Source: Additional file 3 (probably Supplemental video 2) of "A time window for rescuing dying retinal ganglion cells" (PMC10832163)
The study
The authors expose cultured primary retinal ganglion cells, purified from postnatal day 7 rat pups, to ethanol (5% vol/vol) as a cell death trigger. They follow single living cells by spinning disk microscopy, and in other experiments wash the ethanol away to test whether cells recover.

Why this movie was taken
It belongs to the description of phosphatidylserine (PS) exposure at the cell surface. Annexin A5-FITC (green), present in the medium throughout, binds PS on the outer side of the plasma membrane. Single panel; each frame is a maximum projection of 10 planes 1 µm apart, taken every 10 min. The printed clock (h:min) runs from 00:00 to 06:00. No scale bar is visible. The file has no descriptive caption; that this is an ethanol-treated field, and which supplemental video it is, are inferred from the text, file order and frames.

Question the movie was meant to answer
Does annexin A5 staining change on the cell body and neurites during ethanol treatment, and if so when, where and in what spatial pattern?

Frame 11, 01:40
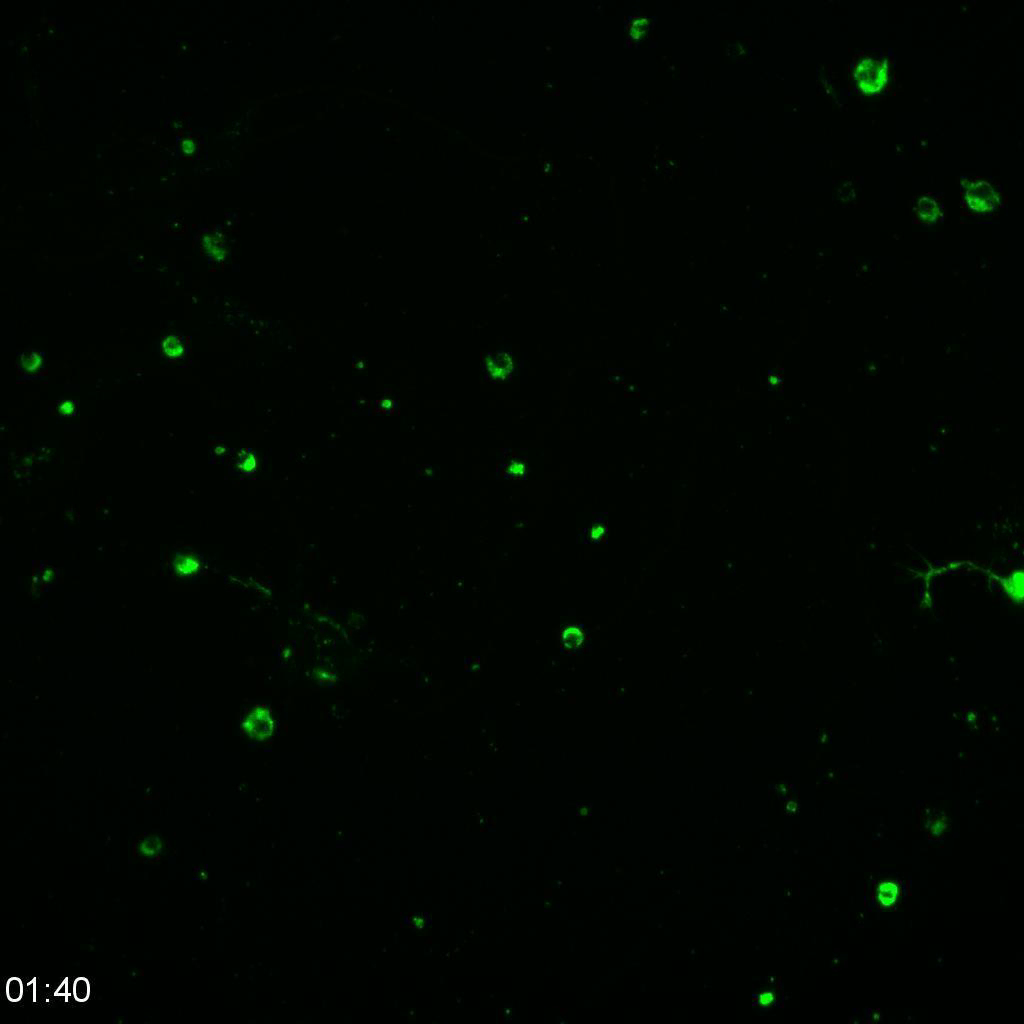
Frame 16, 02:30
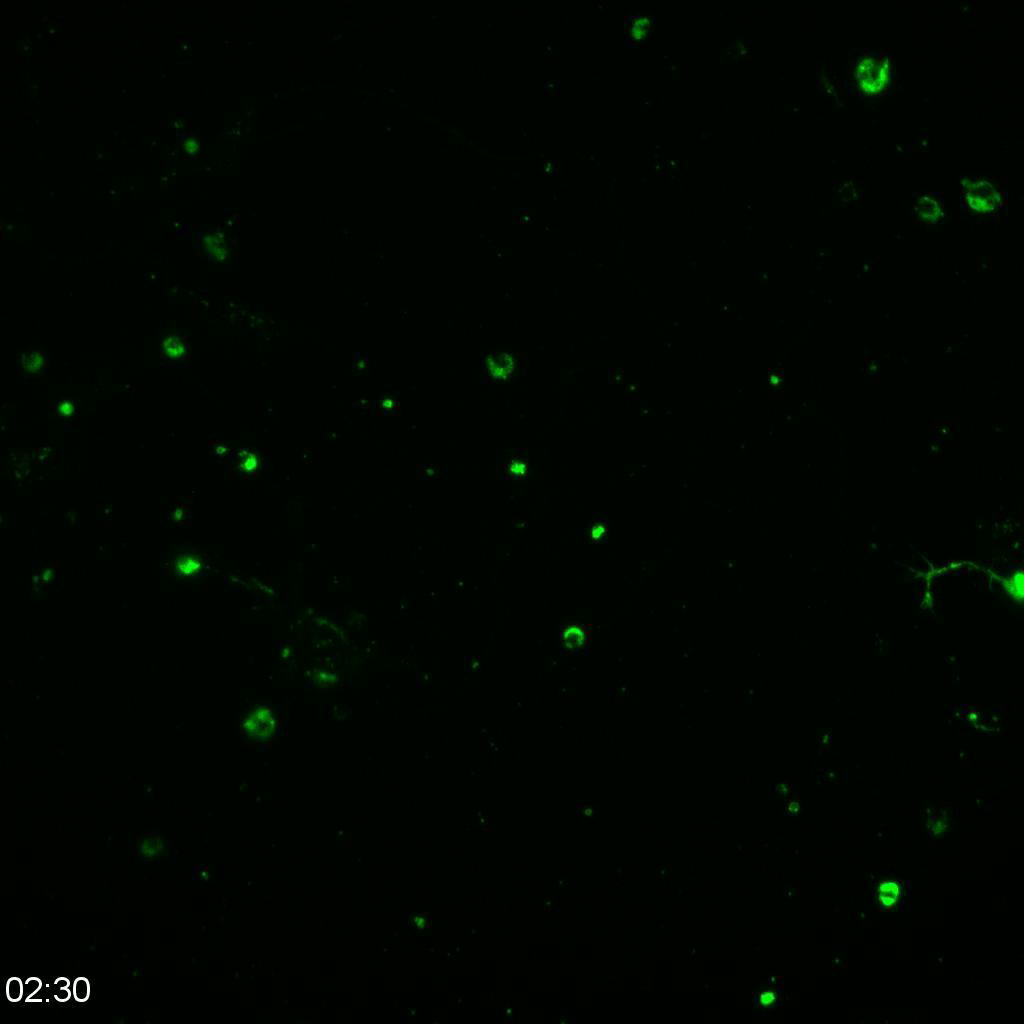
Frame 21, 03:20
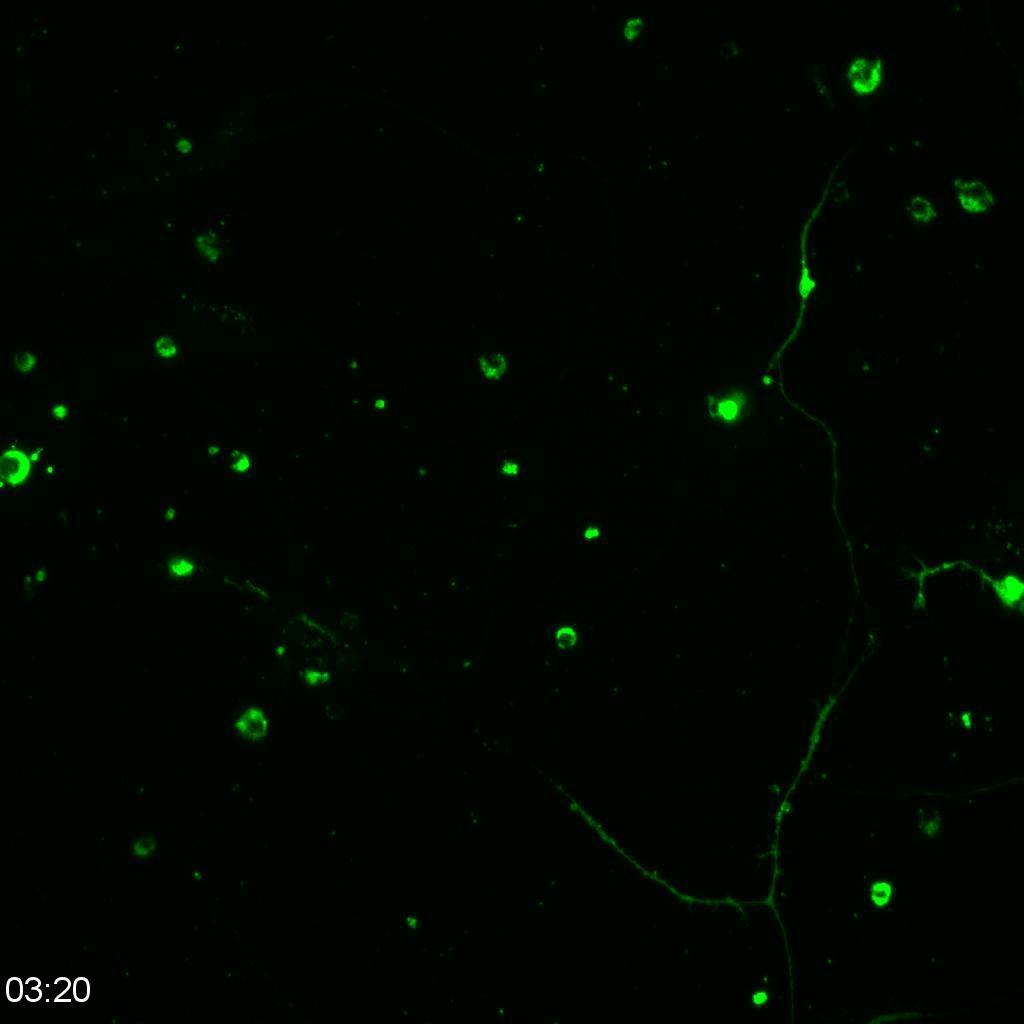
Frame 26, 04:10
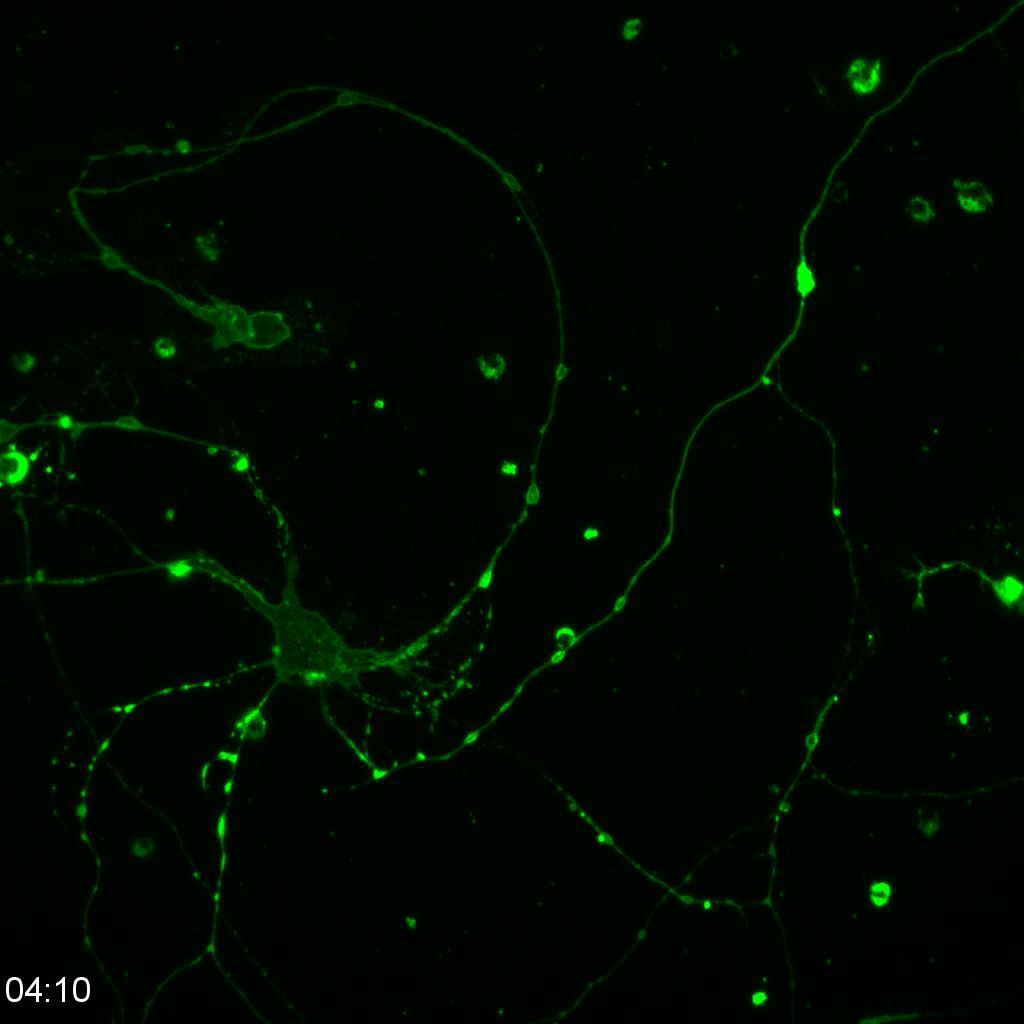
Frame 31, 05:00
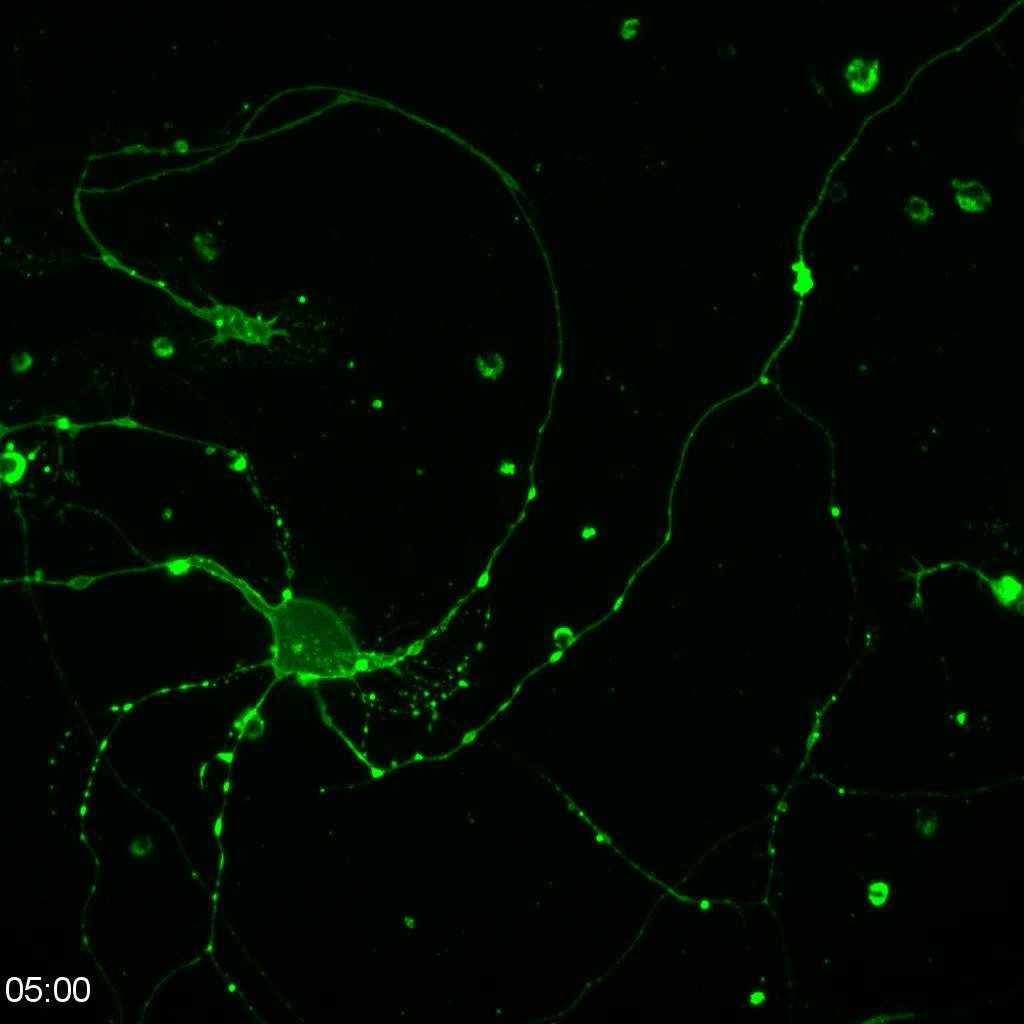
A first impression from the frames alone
Label fronts that start at different times and distances reach the large soma at nearly the same moment. Frames: the spindle process starts by 03:10, the edge neurites at about 03:40 and the looping neurite's far end by 03:50, yet their labels all reach the soma region at about 04:00 to 04:10, when the soma itself turns positive. Inference: independent waves should arrive staggered. Near-coincident arrival suggests that one cell-wide process, such as a falling energy supply with distal parts failing first, sets the order, or that the soma's own failure completes the last stretches. This differs from a simple injury wave travelling to the cell body.

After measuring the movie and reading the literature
Neurites reach soma together in one cell
In one ethanol-treated retinal neuron six branches acquire a cell-death label near the cell body within about ten minutes of one another, but only one of them clearly started much earlier, and a second treated cell did not show the same narrowing.

The claim fails its one available repeat, so that comes first. In the second ethanol cell (Additional file 4) I compared nine branches at their tips and just before they merge. Onset spread did not narrow (SD 10.2 to 11.3 min), although those end segments lie at different depths. Fills, 1-min imaging and ATP or calcium sensors, which the proposed cause needs, cannot be run.

In the main cell the arrival is real. Annexin A5, which marks phosphatidylserine on the outer membrane face, appears near the soma on six of six traced processes at 235-245 min, about one frame interval, at every threshold tried similar in spread. The soma follows or coincides at 243-252 min. The staggered start depends mainly on one process. The spindle-bearing one begins at 186 min; the other five begin at 222-237. With it the spread narrows from SD 18.8 to 3.5 min; without it from 5.9 to 3.8, not demonstrable. Only three of six show an outer-to-inner delay of a frame or more. The spindle front also runs outward, so it began mid-process. A beaded process on the right is positive by 188 min and fades short of the soma; if it belongs to this cell it breaks the synchrony.

What does repeat is direction. In Additional file 4 six of nine branches label inward by at least 10 min and none outward, and onset falls with path distance in both cells (Spearman -0.70, -0.57). There, however, the soma turns positive at 238-247 min, well before the proximal arbor at about 281-296 min, with only a slow short creep along its stalk. So, in one of two cells, soma exposure did not wait for the neurite fronts. The presumed control shows one edge cell changing within one or two frames.

I read the coincidence mainly as a fast, nearly cell-wide event sampled coarsely, plus one early local front (about 45%). A schedule in which outer neurite fails before proximal neurite is the close rival (about 35%). An energy failure is inference: published work finds ATP loss and calcium entry before annexin in axons (PMC8612704), but a model of ischaemia does not give distal-first calcium (PMC12485914).

The source already states neurite-to-soma progression for this field and soma origin for the other. It does not, in the passages and figures examined, time multiple fronts; Fig. 1B omits 04:10. Figs 2, 3, 6 and 8 add no front timing. The remainder that is new is small: six near-coincident arrivals in one cell, and separate outer starts in the soma-origin example.

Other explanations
(1) Compartment schedule: outer neurite crosses a threshold before proximal neurite under one bath insult, soma separately, about 35%. For: inward order in 6 of 9 branches, 0 outward, in Additional file 4; Spearman -0.70 and -0.57 in the two cells (early pixels and the soma disc were excluded). Soma there turns on at 238-247 min, while the proximal arbor reads about 281-296 min. Against: no variance narrowing; in the main cell 900-1,200 px is later than 800-900 px; the spindle starts mid-process.
(2) One front triggers the soma, which lights the last stretches, about 12%. For: last stretches and soma change in one frame interval; in Additional file 4 label does creep from soma along the stalk (234->253 min; hub 264 at 30%, 287 at 50%). Against: several outer neurites positive at 03:50-04:00 before the soma; outward creep in Additional file 4 covers only about 90 px, then meets later inward fronts.
(3) Independent self-propagating waves arriving together by chance, about 5%. For: two-way spindle front. Against: six arrivals within one frame.
(4) Different neurons, about 3% as whole explanation. For: no fill; loop end, edge processes and beaded process unassigned. Against: continuous label to one soma at 04:10.

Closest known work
Nearest: PMC10832163 (opened; source): same movie, neurite-to-soma progression stated. Left as new: near-soma timing of six processes in one cell, and separate outer starts in its soma-origin example.
PMC8448818 (opened passages): rat RGCs with ionophore; cites the group's earlier PS wave moving both ways from an axon injury. Same two-way spread as the spindle; differs in single local injury. The original paper was searched for, not found, not read.
PMC8612704 (opened passages): sensory axons, ATP loss, mitochondria, calcium, then annexin about 0.5 h later; no whole-cell timing.
PMC4547083 (opened passages): NMDA, faster ATP loss in dendrites than soma, but larger mitochondrial depolarisation in soma; no PS.
PMC13392023 (opened passages): PS hotspots at dendritic branch points after NMDA; no arrival timing.
PMC12485914 (opened passages): ischaemia model; calcium is not distal-first, so it does not simply support the energy idea.

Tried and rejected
Drift or repeated frames as the cause: rejected. Threshold choice for arrival: same 9-11 min range at three thresholds. Narrowing as a repeatable rule: failed in Additional file 4 on branch segments before any merging (tip vs last unshared SD 11.4/12.5, 10.2/11.3, 8.0/7.3 min at 15/30/50%; PM p=0.72, 0.73, 0.81), and hand-picked points there also failed (SD 13.8 vs 13.0 at 30%, 1 of 9 measurable branches reversed and 1 tied). The tight hub arrival in a check is not independent evidence because branches share trunks. Soma failure as general completer: not supported by Additional file 4. Distance alone as clock: fails beyond 900 px. Calibre as clock: not measured.

